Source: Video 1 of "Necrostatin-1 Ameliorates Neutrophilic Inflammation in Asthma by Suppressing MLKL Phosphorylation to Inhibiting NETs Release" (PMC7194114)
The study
The authors isolate neutrophils from the blood of healthy human donors and film them in culture. They study the release of neutrophil extracellular traps (NETs, extracellular DNA webs) after stimulation with the chemical PMA, and test whether the small molecule necrostatin-1 (Nec-1) affects it. Related work uses a mouse asthma model.

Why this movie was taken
It is the control group (captioned "Ctrl") of a set of four; the other three received PMA alone or PMA with one of two Nec-1 doses. A single panel overlays transmitted light (grey, cell shape and structure) with Sytox Green (green), a DNA dye that does not cross intact membranes, so it reports DNA in cells with a permeable membrane or DNA outside cells. Imaged on an automated live-cell system at 36°C; the methods state one image every 5 min for 4 h. The printed clock runs from 0:00 to 4:00:01 (h:min:s). Scale bar 100 µm.

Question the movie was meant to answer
Over 4 h without PMA or Nec-1, what happens, if anything, to the shape of the neutrophils and to the Sytox Green signal?

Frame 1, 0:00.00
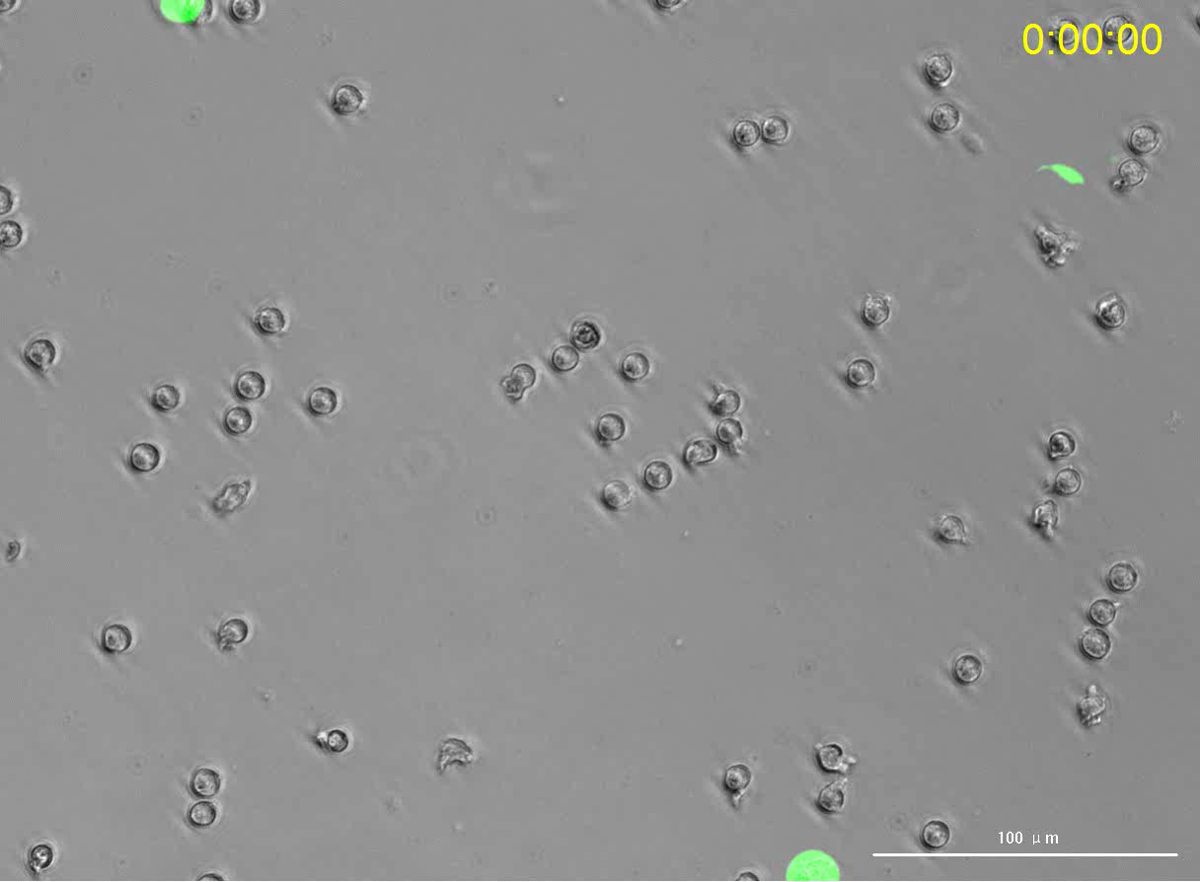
These are human blood neutrophils, short-lived white cells with a lobed nucleus and granule-packed cytoplasm. In the body they circulate as spheres, then adhere, polarise and crawl by pushing out actin-rich protrusions at sites of infection. PMA activates protein kinase C directly; in other work this drives an NADPH oxidase burst, and within about two hours chromatin swells to fill the cell and the membrane ruptures, releasing DNA as a NET (PMC6138659). These cells get no PMA and no Nec-1, so they set the baseline: how far isolation, contact with the dish and ageing alone change shape or membrane integrity.

At the start, the population is largely resting and intact. Most cells are spheres about 10 µm across with granular interiors, and they exclude Sytox Green. A minority, roughly a third, have already left the smooth sphere, with an elongated cell, some ruffled or flattened ones and several bearing small protrusions; probably these are adhering or mildly primed by handling. Only four Sytox-positive objects are present: two discs about 18 µm wide, a thin, tapered streak, and a faint speck beside a cell pair, possibly DNA debris. Their DNA was accessible before filming began, so they are probably cells damaged during preparation, the discs perhaps swollen nuclei, and should not be counted as later death.

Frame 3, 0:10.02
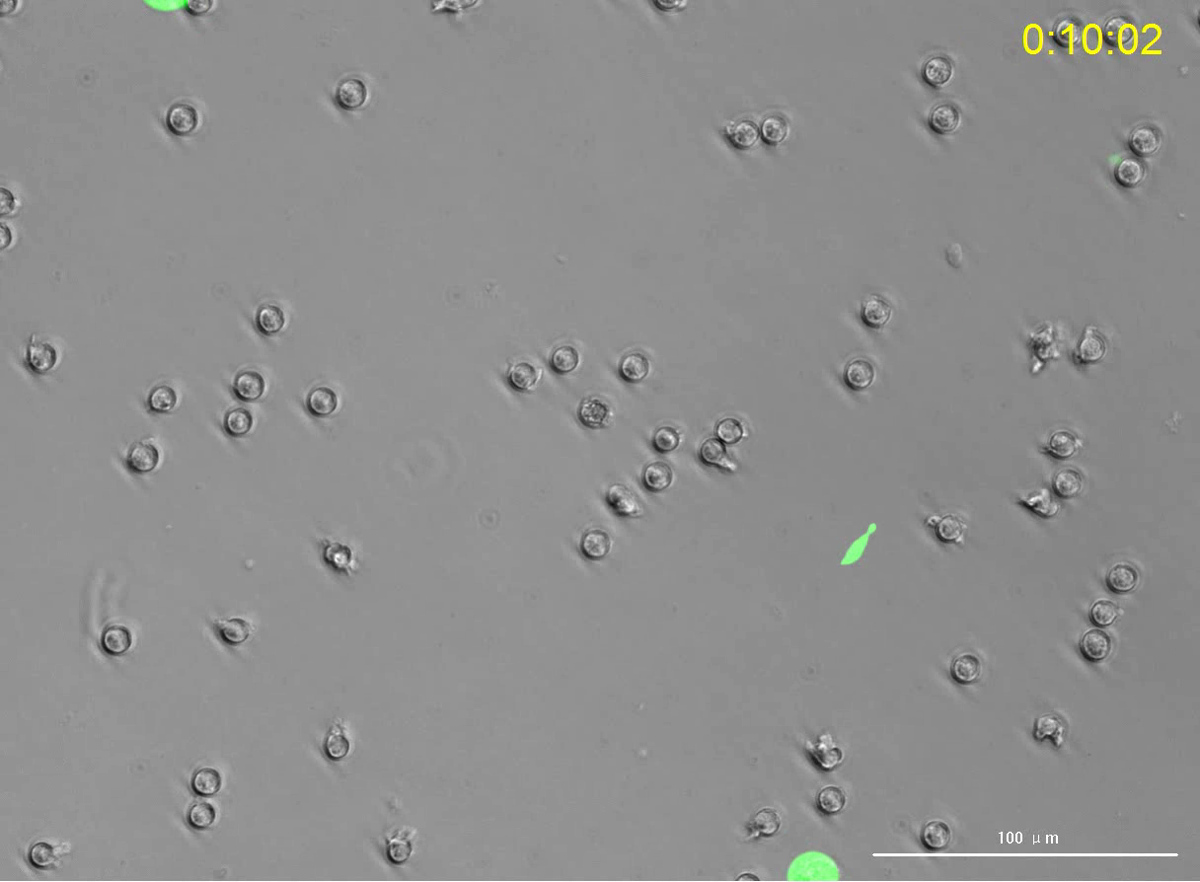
The neutrophils are alive and motile without PMA. A minority are crawling: the elongated cell has moved roughly 40 µm in 10 min, a ruffled cell has travelled toward its neighbour, and a crescent-shaped cell has rounded up, moved and pushed out new protrusions. This reversible shape change probably reflects actin remodelling after contact with the dish and mild priming by isolation, rather than NET formation. Many spheres, including several pairs and short chains, have hardly moved and are probably attached. At least two smooth spheres, however, slid 20–27 µm in 5 min along one common direction without polarising, so weakly attached cells are probably carried by a slow drift of the medium.

No intact cell has become Sytox-positive, so crawling cells keep their membrane barrier. The Sytox-positive streak has travelled about 140 µm on the same general heading as the sliding spheres while turning and changing outline. It is probably a loose dead-cell remnant carried in the medium; its tapered shape resembles a polarised cell, but the shared heading makes crawling unlikely.

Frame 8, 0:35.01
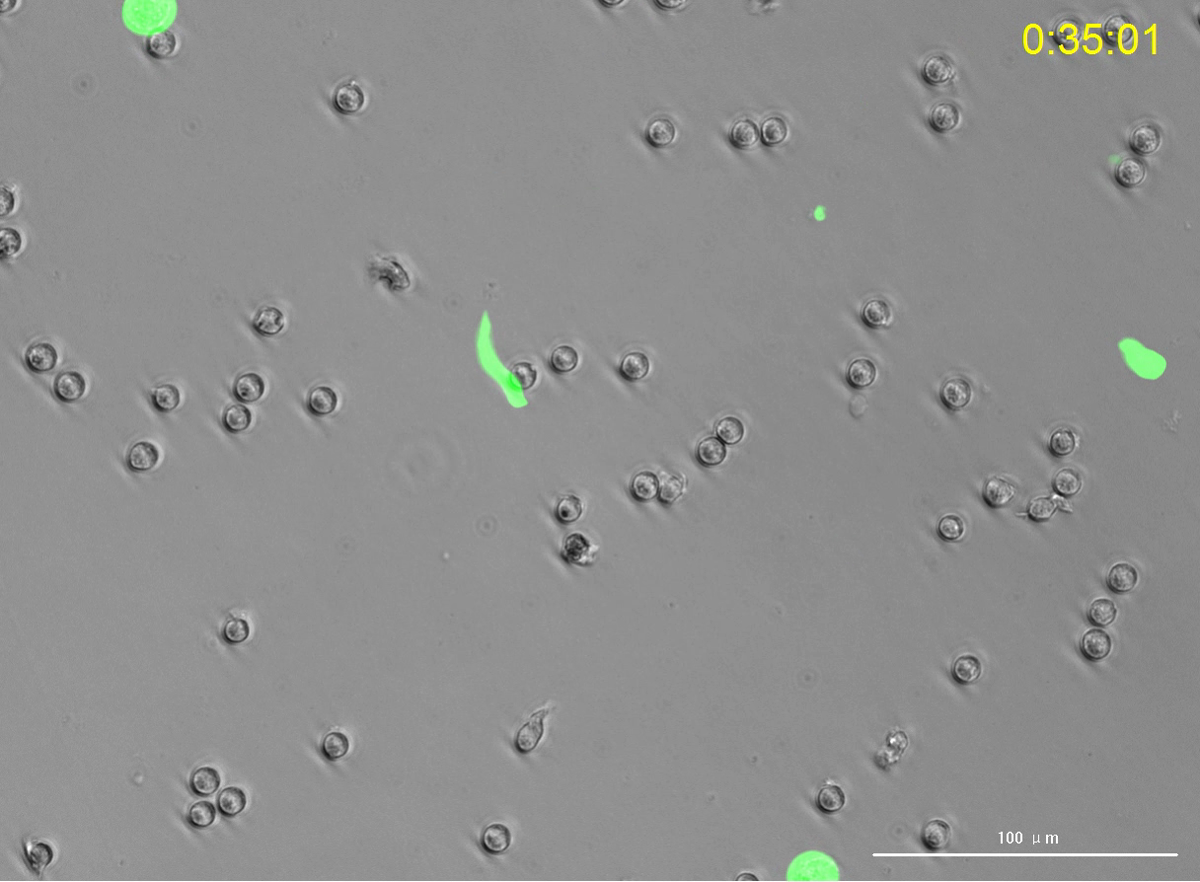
Without PMA the neutrophils remain viable and keep switching between crawling and resting. Several that bore ruffles or protrusions at 10 min are now smooth spheres near the same spots, while others have elongated. This reversibility suggests transient priming with actin turning over, not a one-way path to NETs. Ruffled cells in the central cluster have exchanged neighbours on wandering paths, including against the drift described next.

Several smooth spheres glide up to about 95 µm on one shared heading without polarising, so they are probably weakly attached and carried or rolled, while firmly attached cells stay put. Loose Sytox-positive material follows the same heading, which favours drifting debris over a crawling cell. The streak has left, and a flexible ribbon some 30 µm long, a speck and a compact blob have arrived. The ribbon is probably DNA released elsewhere; its source, including a NET off-field, cannot be judged. No intact cell here has become Sytox-positive, and the one the ribbon overlaps keeps its round outline.

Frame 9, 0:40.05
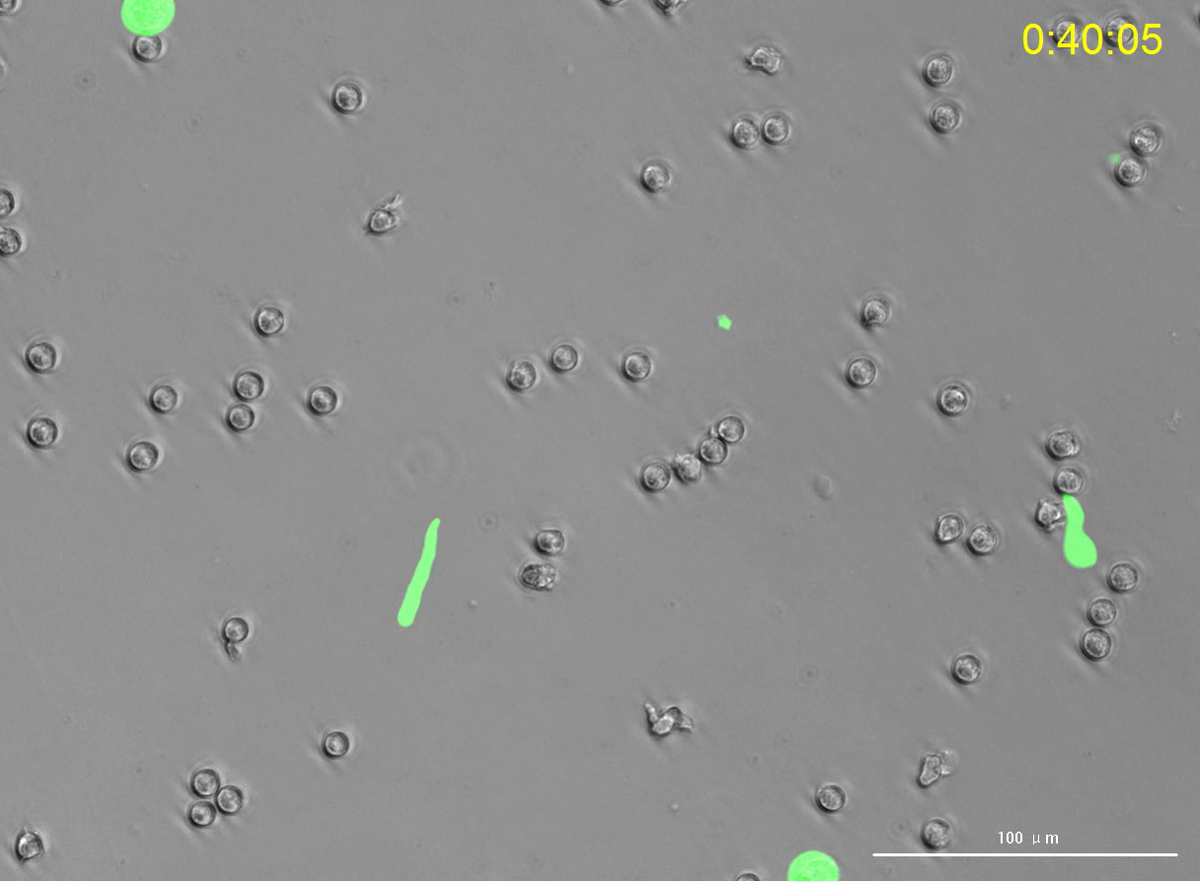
The unstimulated neutrophils keep their membranes intact and their actin active. One ruffled cell has crawled about 18 µm against the drift, now with a narrow protrusion, and a small cell's projection has switched sides. The elongated cell has probably become the many-armed one some 45 µm away, across the drift, about 9 µm/min and within known neutrophil speeds. Two pairs have joined into a chain of four, partly by a ruffled cell moving upstream. A few spheres still slide downstream, so some contacts may be passive.

The Sytox-positive ribbon and blob have travelled about 75 and 60 µm on the same heading, supporting passive transport. The ribbon has straightened; the blob is longer, its narrow end touching a round neutrophil and its bulk downstream. It may have snagged and stretched, as sticky DNA would. Release from that neutrophil is less likely, because the cell stays round and excludes dye.

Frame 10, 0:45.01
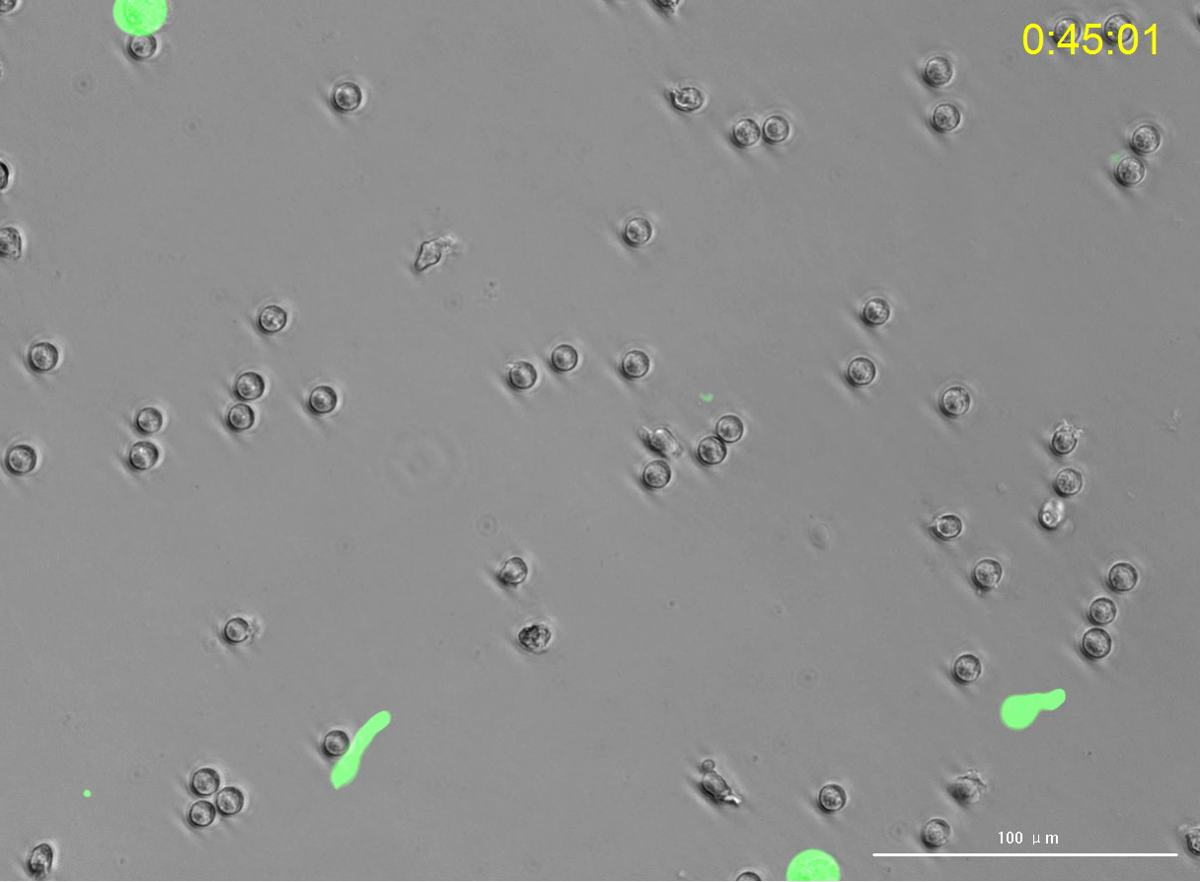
The unstimulated neutrophils go on crawling and reshaping with membranes intact, and their contacts prove transient. The chain of four has broken because its ruffled member left the line, elongating beside an end cell while the other three stayed put. The many-armed cell, if tracked correctly, has moved about 27 µm and gathered into one elongated body with a narrow process, probably actin protrusions resolving into a single axis. A round cell has pushed out new ruffles, so activation still comes and goes cell by cell. A few spheres slide downstream, probably weakly attached.

The Sytox-positive blob has left the neutrophil it touched, which remains round and dye-excluding, so release from that cell is now very unlikely. The snag was brief at best: the blob covered about 59 µm, much like the ribbon's 61, and kept its tail without tension. The ribbon now lies against another intact neutrophil, again probably by drift.

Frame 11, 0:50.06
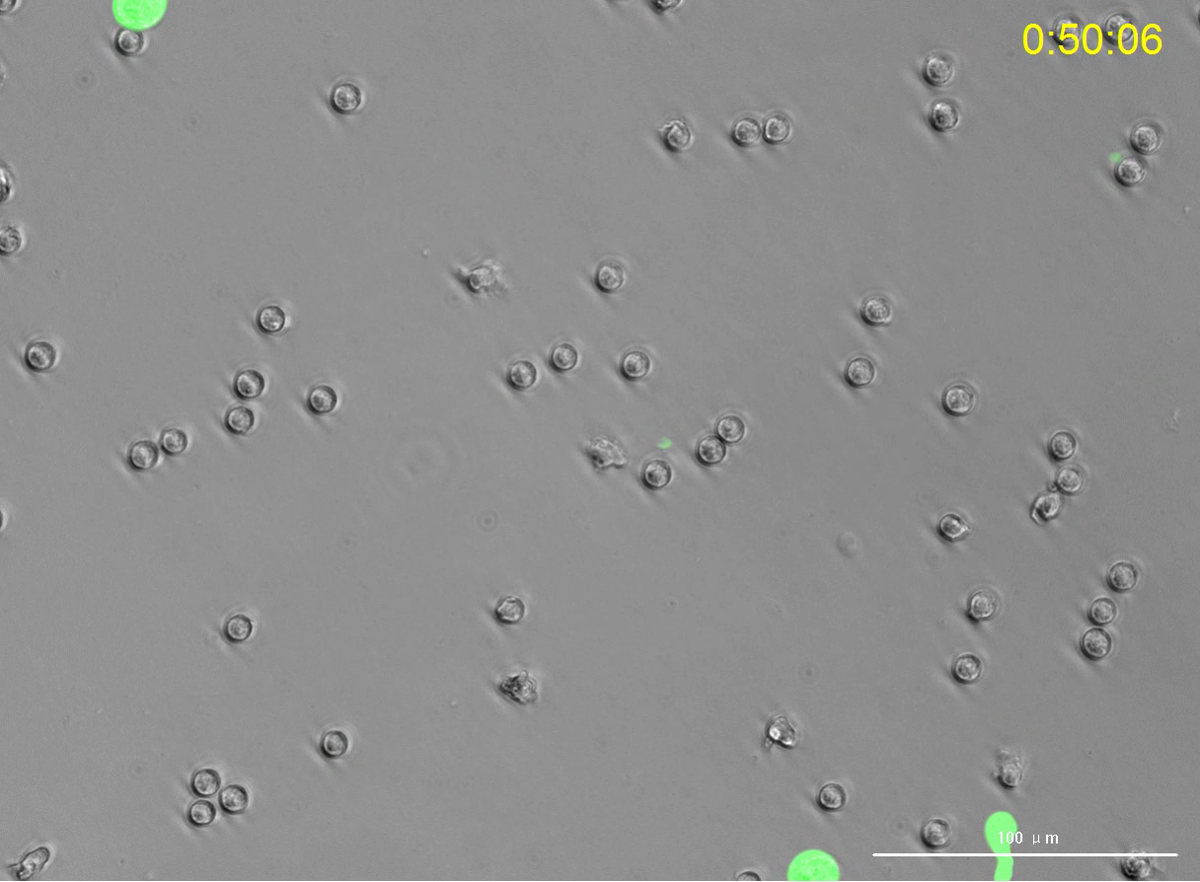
Without PMA the neutrophils still exclude Sytox Green and keep crawling, now with clear evidence of active propulsion. The cell that had become elongated has probably moved about 28 µm almost straight upstream, drawing into a compact body with a small knob, which passive drift cannot explain. A flattened ruffled cell also moved upstream, about 16 µm. In the central cluster, the ruffled cell crawled about 19 µm away from its partner, confirming that this contact was brief.

Activation remains reversible: at least two ruffled cells are smooth spheres again at the same spots, and another has shifted its protrusion to the opposite side. This fits local actin assembly and disassembly. One sphere shifted sideways to join a neighbour, by crawling or rolling; a few others slid downstream.

The Sytox-positive blob has drifted on and turned, its narrow end now leading, as a tumbling, soft DNA mass would. The ribbon has left, and the neutrophil it lay against is still round and dye-excluding, so that cell was not its source.

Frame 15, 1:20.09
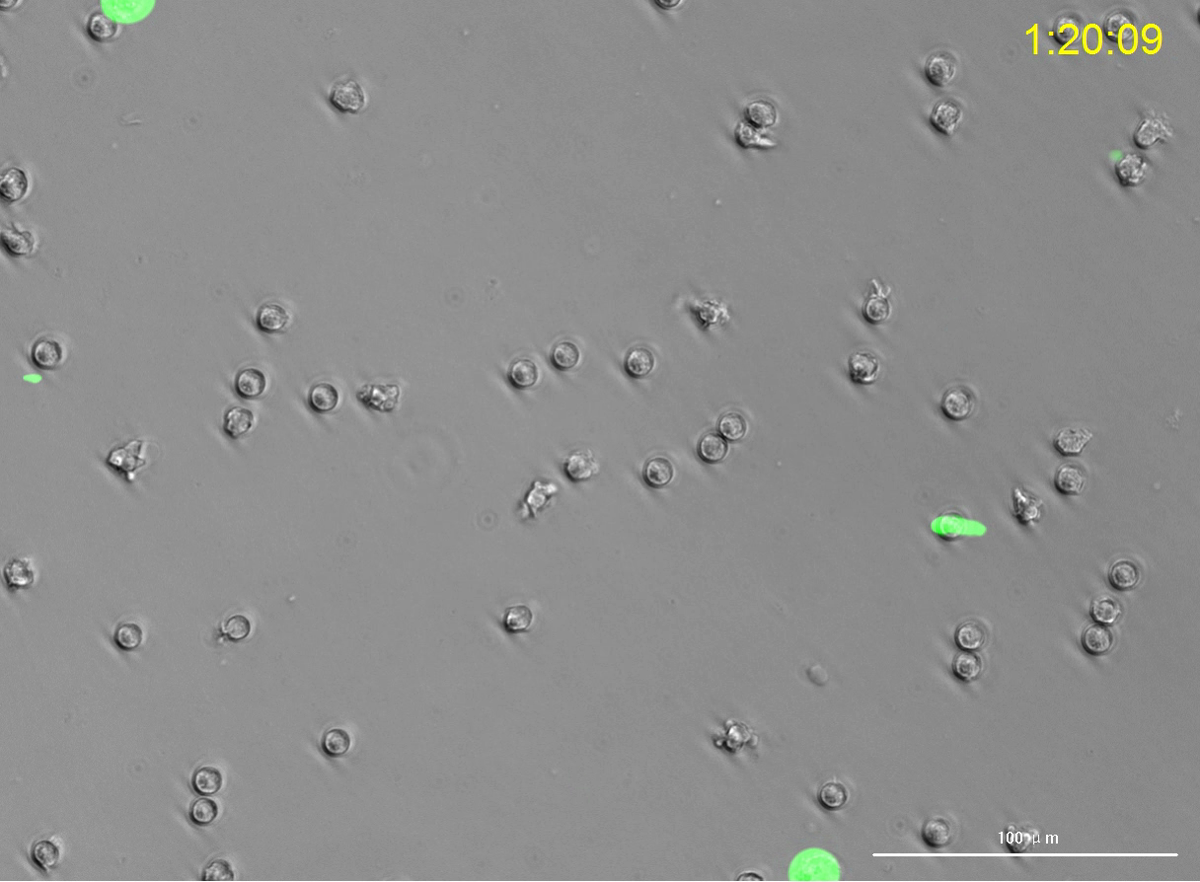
More of the unstimulated neutrophils are now activated: clearly ruffled or polarised cells have risen from about ten to nearly twenty of roughly fifty. Many changed where they sat. One sphere built a protrusion over about 15 min, and both members of a pair beside a fixed Sytox-positive speck have roughened. This is probably integrin-dependent adhesion and actin assembly as cells age on the dish, although contact with DNA debris might contribute. It is not NET formation: these cells still exclude Sytox Green.

Attachment may govern which cells move. In one pair, one member ruffled in place while its still-smooth partner slid about 65 µm downstream. Elsewhere, a sphere drifted into a neighbour within 5 min and has stayed, so some contacts last.

The elongated Sytox-positive body over a round neutrophil arrived from elsewhere, travelling about 60 µm in 5 min and becoming shorter and thicker. The cell was dye-excluding just before and its outline persists, so it is an unlikely source, but the overlying signal hides its present dye status.

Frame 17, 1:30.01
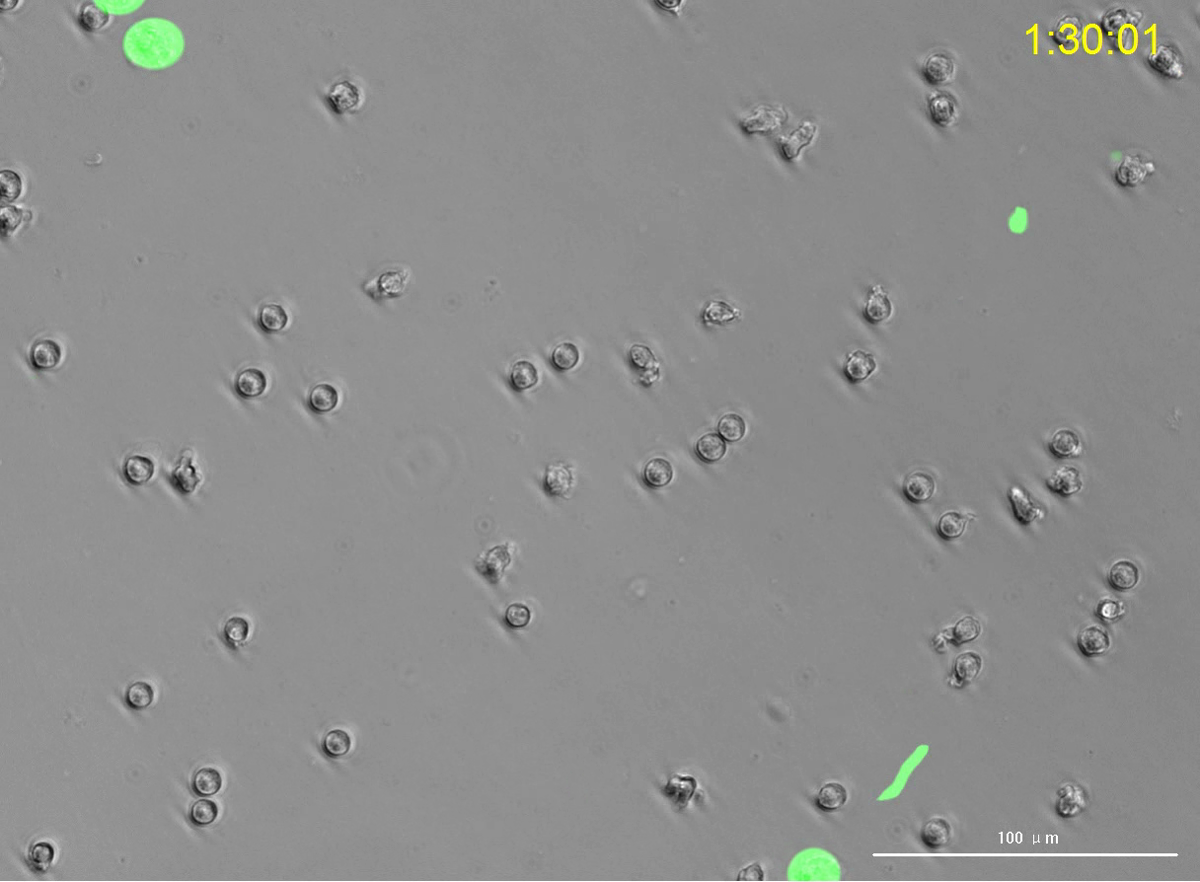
The unstimulated neutrophils still exclude Sytox Green while activation comes and goes from cell to cell. The neutrophil hidden beneath the elongated Sytox-positive body was uncovered within 5 min, intact and dye-excluding, and has since extended a thin process, so it did not release that DNA. The body drifted on about 85 µm, lengthening as soft DNA can.

Actin protrusions form within minutes. In one smooth pair, the upper member first ruffled on its upstream side, then both bore protrusions facing downstream; in another pair, both members are now flattened and elongated. A many-armed cell has probably rounded up, so this remains reversible. One ruffled cell crawled roughly 37 µm upstream, whereas a smooth sphere slid about 30 µm downstream without polarising, supporting the link between weak attachment and passive transport.

A new Sytox-positive disc about 20 µm wide entered from upstream already labelled, and a blob drifted in too. Added signal therefore reflects imported dead material, not death seen here.

